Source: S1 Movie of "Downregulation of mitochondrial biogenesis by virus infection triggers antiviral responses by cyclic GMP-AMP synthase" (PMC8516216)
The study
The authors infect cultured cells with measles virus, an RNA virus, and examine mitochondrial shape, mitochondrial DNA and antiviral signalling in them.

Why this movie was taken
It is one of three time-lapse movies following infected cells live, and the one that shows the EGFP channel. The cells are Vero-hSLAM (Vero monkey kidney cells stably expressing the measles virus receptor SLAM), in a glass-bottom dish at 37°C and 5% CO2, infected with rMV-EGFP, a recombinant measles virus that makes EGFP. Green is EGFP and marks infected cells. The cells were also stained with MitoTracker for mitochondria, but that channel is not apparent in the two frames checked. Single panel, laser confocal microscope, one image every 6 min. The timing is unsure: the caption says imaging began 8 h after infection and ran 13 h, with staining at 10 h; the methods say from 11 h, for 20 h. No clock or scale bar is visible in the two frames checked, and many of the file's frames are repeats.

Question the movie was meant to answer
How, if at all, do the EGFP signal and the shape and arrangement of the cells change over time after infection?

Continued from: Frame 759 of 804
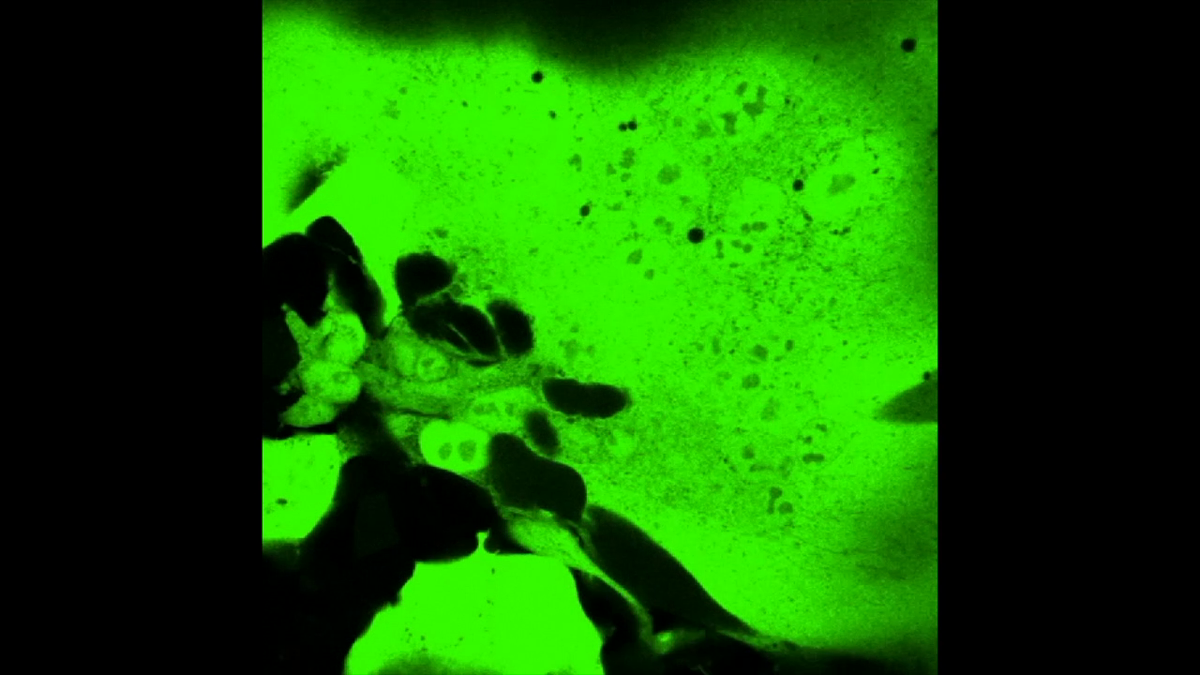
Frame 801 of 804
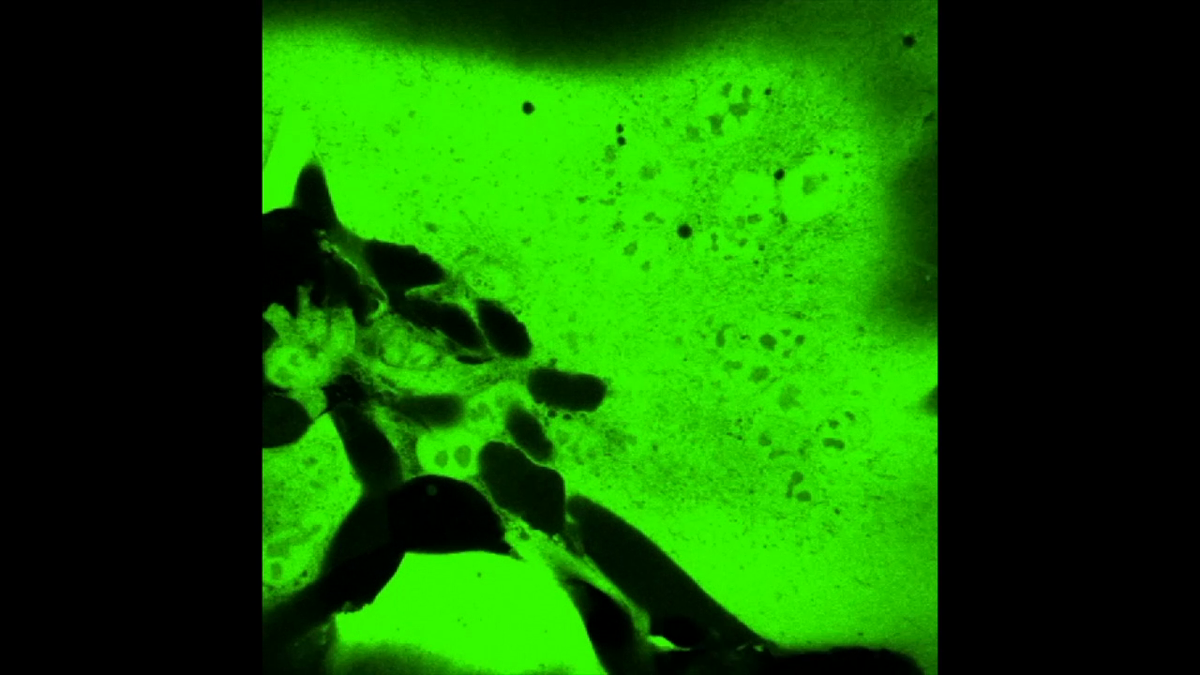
Fusion continues late in infection, and the very bright body at the outer end now shows it clearly. A previously dark cell just below it gains faint EGFP, then brightens as the body drops from near-saturation, and the two reach nearly the same intermediate level within about 12 min. A cleft separates only part of their margin: beside it the two are already continuous without a sharp edge while their levels are still evening out. The cleft then shortens and closes, and the shared outline smooths. This sequence fits fusion over one part of the contact followed by merging of the rest, but does not reveal the size of the first pores. Nucleolus-like patches show up in both partners as the EGFP falls below saturation and fills the dark cell.

The giant syncytium's remaining slit narrows until barely visible, further supporting a single body, and its nuclear clusters persist. Its right margin dims diffusely, probably because the edge thins or leaves the focal plane. An EGFP-free cell extends a pointed tip into the syncytium, and an EGFP-poor oval gradually appears in the thin central sheet. Both contain stained mitochondria in the companion recording, so the oval is probably an unfused cell coming into the focal plane. The bottom body stays very bright beside dark neighbours, so fusion remains selective.

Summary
Measles virus enters Vero-hSLAM cells through SLAM and expresses EGFP with its own genes. In other work, H and F then fuse infected cells to SLAM-bearing neighbours. The file holds 134 different images; at 6 min each they span 13.3 h, which agrees with the caption's 13 h rather than the methods' 20 h. Times below are hours after infection for a start at 8 h, then at 11 h.

At the start, three cells express EGFP clearly and a few others faintly. By frame 207 (about 11.4 or 14.4 h), bright cells have emptied EGFP into dim neighbours, forming a thin sheet with several probable nuclei. Up to frame 507 (about 16.4 or 19.4 h), the infected cells form several large bodies, some touching without mixing, with infected strands stretched between cells that stay free of EGFP. By frame 657 (about 18.9 or 21.9 h), EGFP is near saturation and the bodies are partly exchanging cytoplasm. By frame 801 (about 21.3 or 24.3 h), most of the field is probably one giant multinucleate syncytium, although some neighbours remain separate.

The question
The EGFP signal rises from a few moderately bright cells to near-saturation across much of the field; its displayed total grows about 50-fold, an underestimate once the signal saturates. Separate compact or tapered cells become broad sheets, then one giant syncytium with many probable nuclei, enclosing islands of EGFP-free cells. Frames 1, 207, 507, 657 and 801 show this sequence. Donor dimming with recipient brightening within 6 to 24 min, noted before frames 105, 207, 411 and 801, best supports fusion.

The movie answers the question clearly for overall spread and cell arrangement, but only partly for individual fusions and late expression. Saturation, thickness changes, cells entering the field, missing membrane and nuclear markers, and an uncertain start time limit it. It shows nothing about mitochondria by itself; the companion recordings show the same field with MitoTracker. There is no uninfected control culture.

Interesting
1. Fusion is selective. One bright cell spared its infected neighbour but joined dim cells (before frame 207), and EGFP-free cells remained within the syncytium to the end. Most of these dark islands contain stained mitochondria in the companion recording, so they are cells, not gaps. Infected cells may lose surface SLAM, while the spared EGFP-free cells may display too little of it from the start. Confidence: high for selectivity, low for the cause. Test: label surface SLAM, H and F live, and maintain SLAM with a regulated transgene.

2. Cytoplasm mixes before outlines fully merge. Before frame 801, EGFP nearly evened out in about 12 min while a cleft still divided part of the margin; beside the cleft the two cells were already continuous. Fusion may start at one part of the contact and spread, perhaps with actin's help. Confidence: low to moderate, from one case in one optical plane, and pore size is unknown. Test: fast three-dimensional imaging with a membrane marker, size-graded tracers and actin inhibitors.

3. Nuclei appear to cluster. Groups of nucleolus-like patches, some within round outlines, persist in the giant syncytium (frame 801), and the companion recording shows several round mitochondria-free areas grouped amid dense mitochondria there. Microtubule motors may gather nuclei, or slow dispersal after fusion may leave them grouped. Confidence: moderate for clustering, low for mechanism. Test: track a histone marker with and without dynein or microtubule inhibition.

